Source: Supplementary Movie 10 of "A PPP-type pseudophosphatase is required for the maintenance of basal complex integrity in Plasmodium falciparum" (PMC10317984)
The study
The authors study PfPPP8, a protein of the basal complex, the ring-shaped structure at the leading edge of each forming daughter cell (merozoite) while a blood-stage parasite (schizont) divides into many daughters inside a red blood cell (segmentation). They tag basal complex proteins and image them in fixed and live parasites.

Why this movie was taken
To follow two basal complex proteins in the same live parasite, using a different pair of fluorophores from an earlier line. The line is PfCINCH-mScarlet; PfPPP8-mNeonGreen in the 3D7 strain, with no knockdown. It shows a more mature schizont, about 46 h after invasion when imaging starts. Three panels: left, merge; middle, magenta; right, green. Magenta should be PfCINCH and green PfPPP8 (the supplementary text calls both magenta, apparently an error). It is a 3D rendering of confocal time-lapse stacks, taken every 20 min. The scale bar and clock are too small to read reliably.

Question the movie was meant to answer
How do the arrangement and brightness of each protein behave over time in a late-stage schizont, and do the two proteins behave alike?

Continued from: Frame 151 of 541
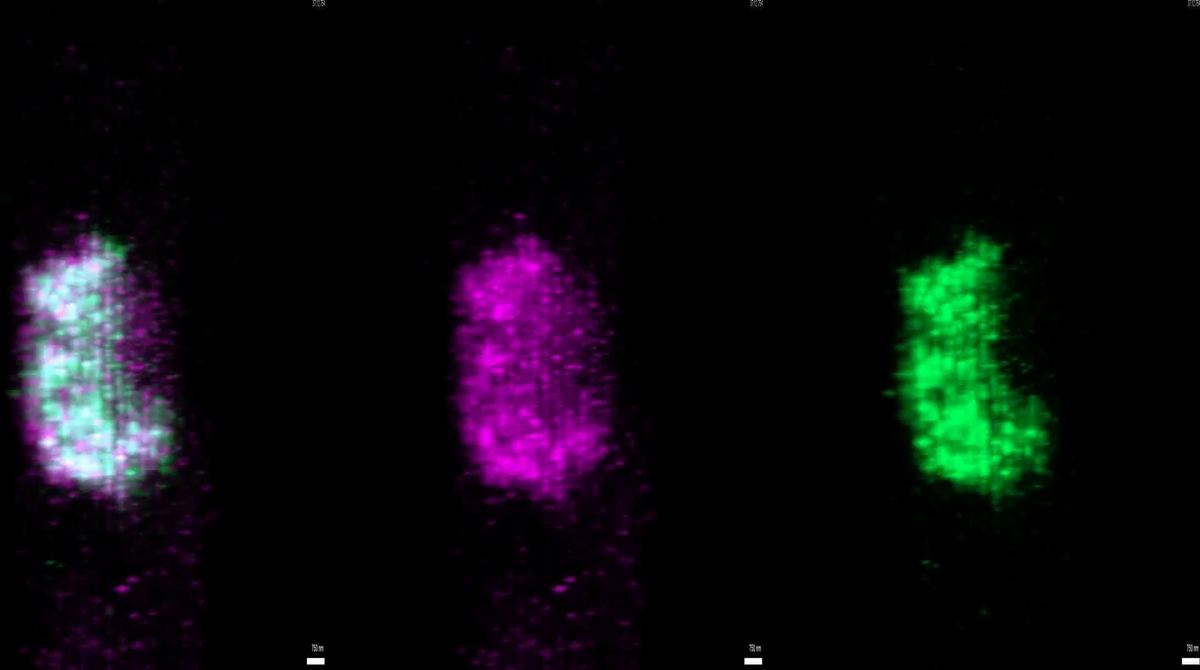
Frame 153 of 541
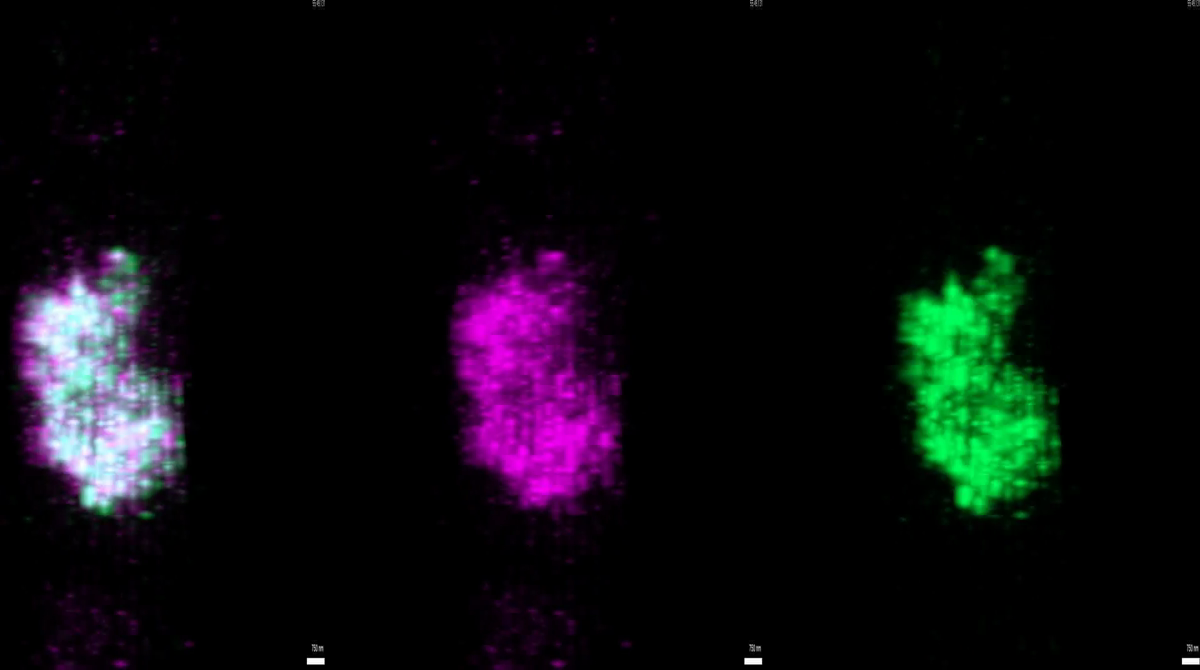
The schizont has reached a new time point, and its basal complexes have regrouped without dispersing. The pattern changes in one step and then holds, so this gives no rate of ring movement. Similar steps came near frames 33 and 91, about 60 frames apart, as regularly spaced stacks would produce.

A small cluster rich in PfPPP8 now stands apart from the main mass at the upper end, while the lower mass reaches farther up the far flank. Daughters shifting or the whole schizont turning between stacks could produce this. Contracting rings could contribute, but this side view resolves no openings, and the field as a whole is no smaller.

Both proteins remain strong and match more closely. PfCINCH in the main mass is about 15% brighter than just before, while PfPPP8 hardly changes. Daughters or rings drawing closer should brighten both, so this may be the start of a real difference, or a small one between stacks. The PfCINCH-only grain over the upper far flank has largely faded, as has much of the haze below the parasite. That favours background for much of the extra grain, although a diffuse pool could be hidden behind the rings.

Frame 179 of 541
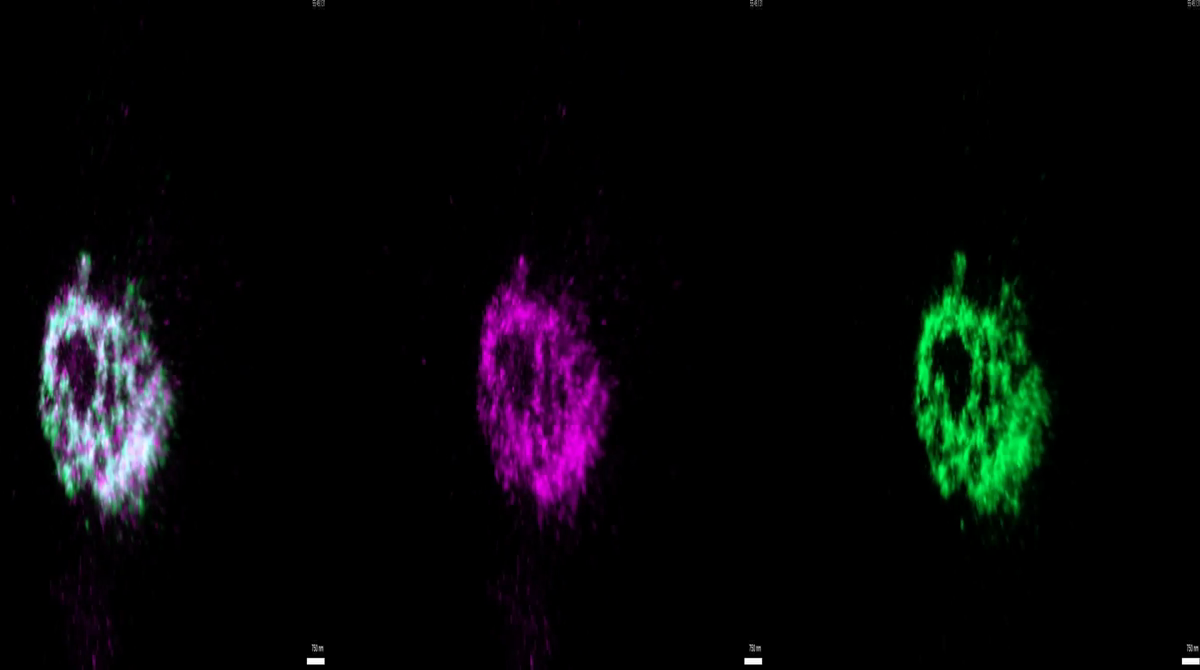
The schizont shows no clear biological change here. As the view turns from the side toward face-on, the solid-looking mass of frame 153 opens smoothly into a shell of basal complexes around a dark hollow. The daughters therefore still surround a shared space after the probable step to a new time point, and the side view's crowding is not evidence of contraction.

Linked strands with narrow slits beside the hollow may be open rings seen obliquely, so complete closure of all rings still looks unlikely. The separate cluster at the upper end resolves into a short projection carrying both proteins, plus a fainter, PfPPP8-leaning strand on the far flank, probably basal complexes at different depths.

PfCINCH follows the same walls. Its fringe on the near flank shrinks as the view turns, as channel offset along the optical axis would predict. Sparse PfCINCH grain remains in the hollow, so a weak diffuse pool, autofluorescence or blur is still possible. Neither protein shows convincing loss.

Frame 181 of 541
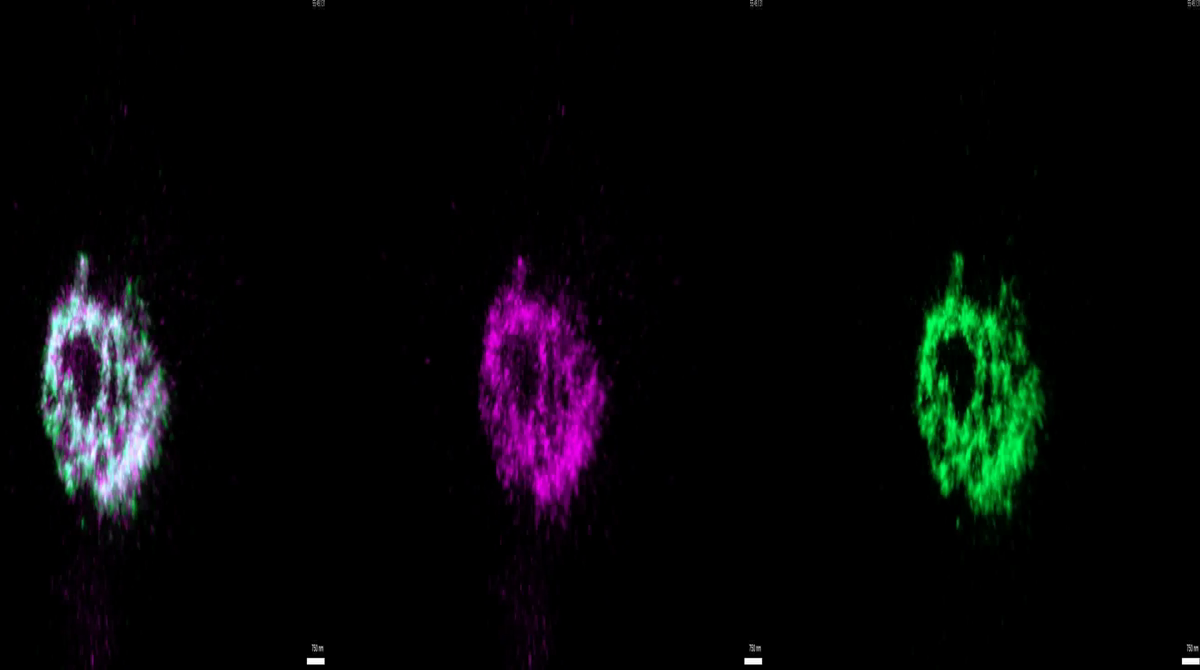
The schizont shows no visible biological change. The same basal complexes turn slightly further toward face-on: the far flank draws in a little, the projection at the upper end thins, and the hollow and the slits beside it stay open and become slightly cleaner. These shifts are small and shared by both proteins, so they reflect viewing angle, not ring narrowing.

PfPPP8 and PfCINCH keep their brightness and follow the same walls, which supports the view that both still sit in one set of structures at this time point. The sparse PfCINCH grain stays within the hollow while PfPPP8 remains nearly absent there. The turn is too small to tell whether that grain lies in the shared space or on a wall in front of or behind it, so its source stays open.

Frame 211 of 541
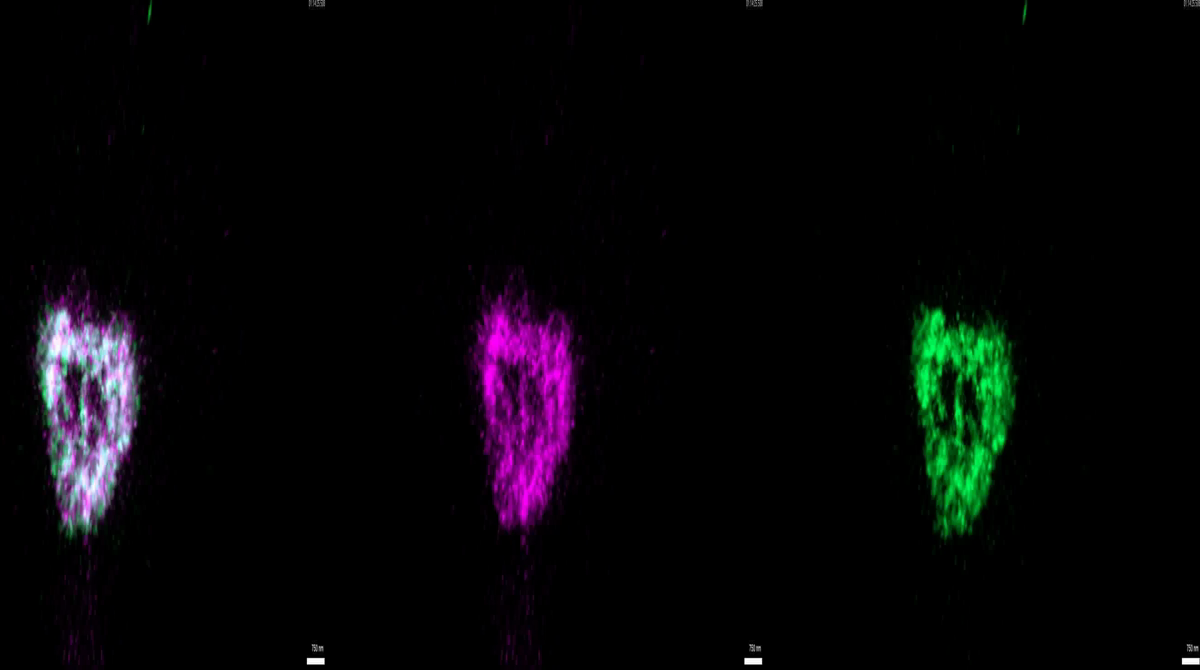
The schizont has probably reached another time point, and its basal complexes now occupy a smaller, more tapered field. The view held still and the pattern stayed unchanged until a single late step, about 60 frames after the last one. Since the background haze keeps its column, a jump in viewing angle is less likely. Daughters packing closer or rings narrowing would fit, but so would the schizont turning between stacks, and no ring can be matched across the step.

The upper projection and far-flank bulge are gone, and strands carrying both proteins now split the hollow into narrow openings. These could be elongated open rings, or walls at another depth crossing the shared space, so closure of all rings is still not shown.

PfPPP8 and PfCINCH remain strong and share the main walls. PfCINCH looks slightly stronger on the upper flanks, perhaps because signal is more concentrated there. Its loose grain again extends beyond PfPPP8 at the upper end, so this may be diffuse protein, blur or channel offset.

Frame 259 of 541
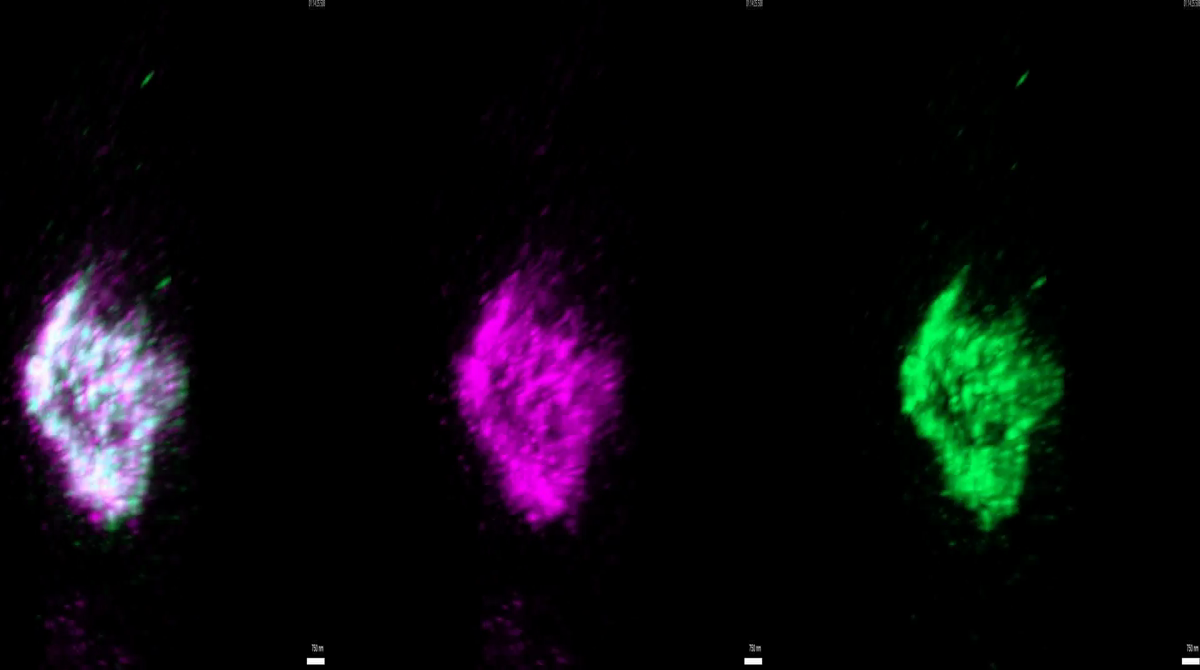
The schizont shows no clear biological change within this interval. Its basal complexes hold still at first, then the view turns quickly toward the side, with the outlying PfPPP8 speck tilting and sliding along with them. The tapered field broadens to well over its former width as it turns, so its narrowness at frame 211 describes one viewing direction and is weak evidence that the daughters packed closer or the rings narrowed. The narrow openings fill in with grain as walls at other depths cross them, which is overlap and not ring closure.

A straight strand carrying both proteins separates along the near flank toward the upper end, probably one or more rings seen edge-on. PfCINCH now fringes that flank outside PfPPP8, reversing the face-on order, which again favours channel offset. Beside the strand's upper end, loose PfCINCH grain spreads where PfPPP8 is sparse, much as in earlier side views. It could be a diffuse pool or blur along the optical axis. Neither protein shows convincing loss.

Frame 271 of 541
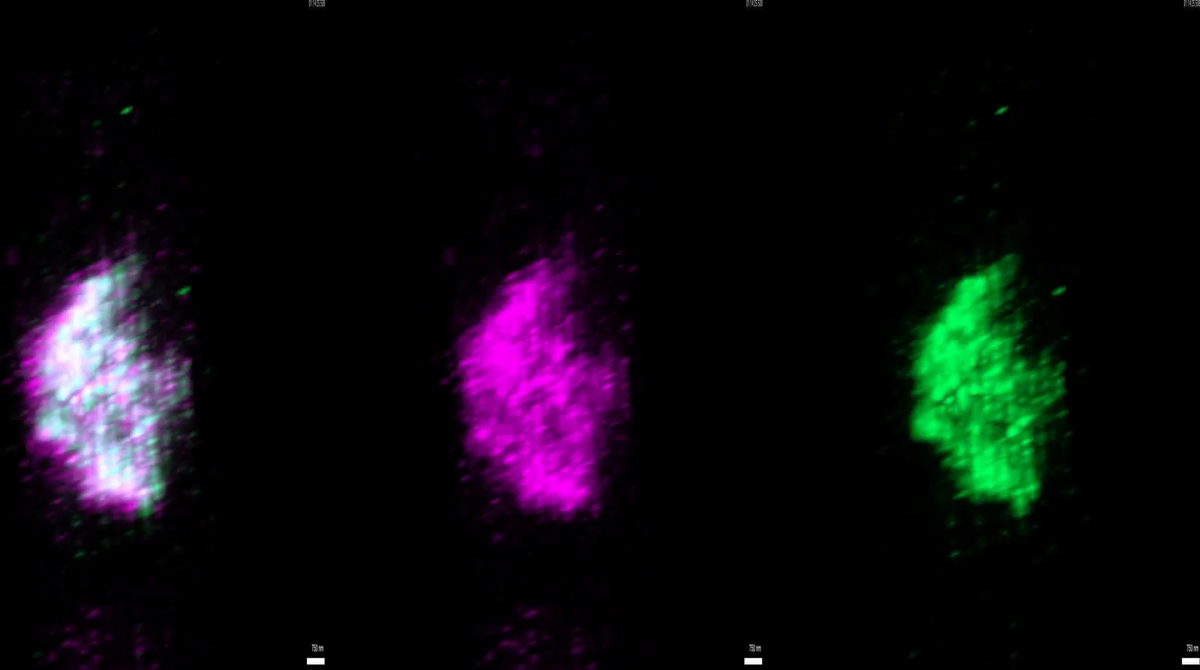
The schizont shows no clear biological change; its basal complexes keep turning smoothly toward the side. The straight strand along the near flank broadens into a dense patch carrying both proteins, so it was probably a curved wall of several adjoining rings seen edge-on rather than one ring. The patch shows no openings, but rings overlapping in depth would hide them. A small PfPPP8-poor opening in the lower half persists through most of the turn and then dims as neighbouring walls cross it, which is not evidence of closure.

PfCINCH's fringe outside PfPPP8 on the near flank widens steadily with the turn, as channel offset along the optical axis would produce. The loose PfCINCH grain beside the strand's upper end shrinks, leaving the upper far flank nearly empty of both proteins. That weakens my frame 259 comparison with earlier side views, and argues against a large diffuse pool there. Both proteins remain strong in the shared walls.

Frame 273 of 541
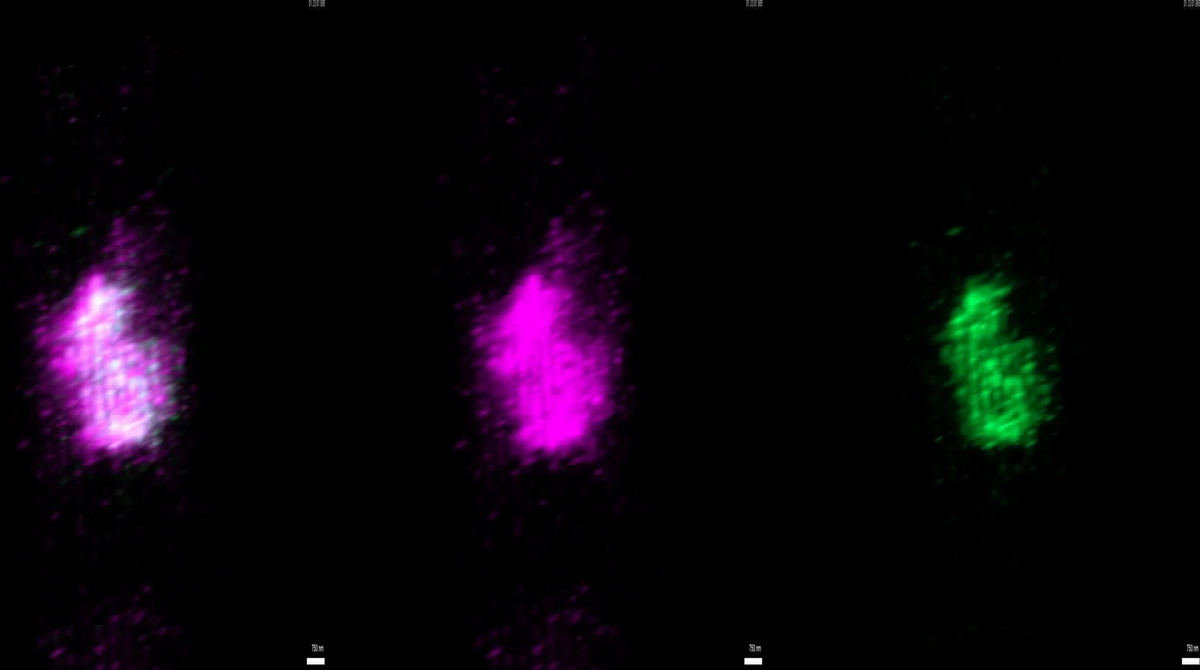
The schizont has reached another time point, and its two basal complex proteins now diverge clearly for the first time. In one step, about 60 frames after the last and then holding, PfPPP8's total displayed signal falls by more than half, while PfCINCH stays bright in an almost solid mass. The field also compacts: it is about a third shorter in PfPPP8, and PfCINCH's bright part is about a quarter shorter. The turn continues from the same side view and the background haze keeps its column, so a jump in viewing angle is less likely.

Daughters drawing together or rings contracting late in segmentation could compact the field, but no openings can be followed from this side view. Compaction alone should brighten both proteins, so PfPPP8 may be leaving the rings or being degraded while PfCINCH stays. mNeonGreen bleaching could also dim PfPPP8. PfCINCH's brightest part gains only slightly in brightness, and its total does not rise. That fits the same protein packed into less space better than new recruitment, though the display is close to its maximum and could hide a gain.

PfCINCH grain also spreads around the mass and above its upper end, where PfPPP8 is sparse. Blur from the brighter rings, a diffuse pool or raised background could contribute, since the surrounding haze strengthens slightly too.

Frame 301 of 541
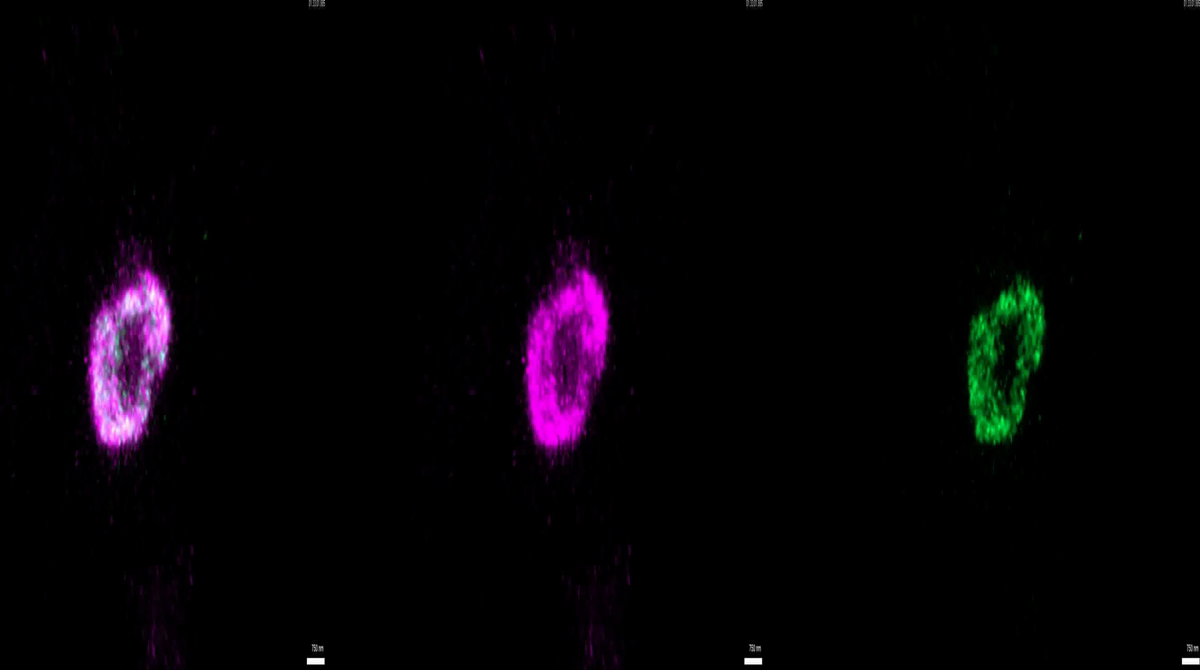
The schizont shows no clear biological change within this interval. As the view turns face-on, the solid mass of frame 273 opens smoothly into one continuous shell of basal complex signal around a dark hollow. The shell keeps its shortened length throughout the turn, so the compaction seen at the last step is not just a matter of viewing angle.

PfPPP8 now sits in fine, closely packed grains, without the linked strands and side slits of earlier face-on views. Many contracted rings gathered around the residual cytoplasm and food vacuole would look like this, but overlap and weaker PfPPP8 signal could also hide openings.

PfCINCH fills the same wall more evenly and remains much brighter, so the divergence persists. PfPPP8 shows no obvious pool elsewhere, leaving loss, degradation or bleaching possible. The loose PfCINCH around the mass largely disappears face-on, so at frame 273 it was mostly optical blur; a faint tuft at the upper end and weak signal in the hollow remain.

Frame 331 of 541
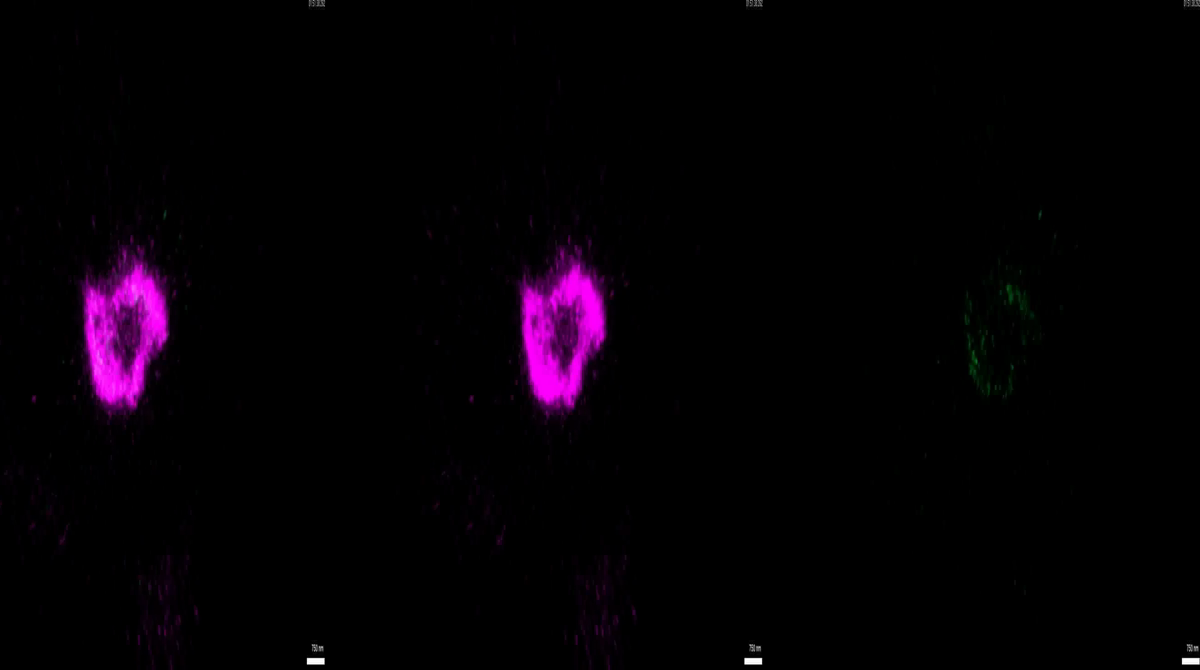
The schizont has probably reached another time point and now keeps PfCINCH while losing most of its PfPPP8. The shell of basal complexes held still and unchanged until a single late step, again about 60 frames after the last. Both sides of the step are near face-on, so a change of view is unlikely to explain the drop.

PfPPP8 is reduced to sparse, faint grains that still trace the shell, and no new pool appears elsewhere. It was therefore probably degraded, or released and diluted below detection. Bleaching should dim a signal gradually, whereas PfPPP8 stayed strong over several time points and then fell in two steps. A PfPPP8-channel speck outside the parasite remains visible, which also weakly argues against a detection failure.

PfCINCH stays bright in a shorter shell, notched at its upper end, around a smaller hollow. Late contraction and tighter packing of daughters would fit, though single rings are unresolved. The shell shows no dispersal, so there is no sign of egress yet.

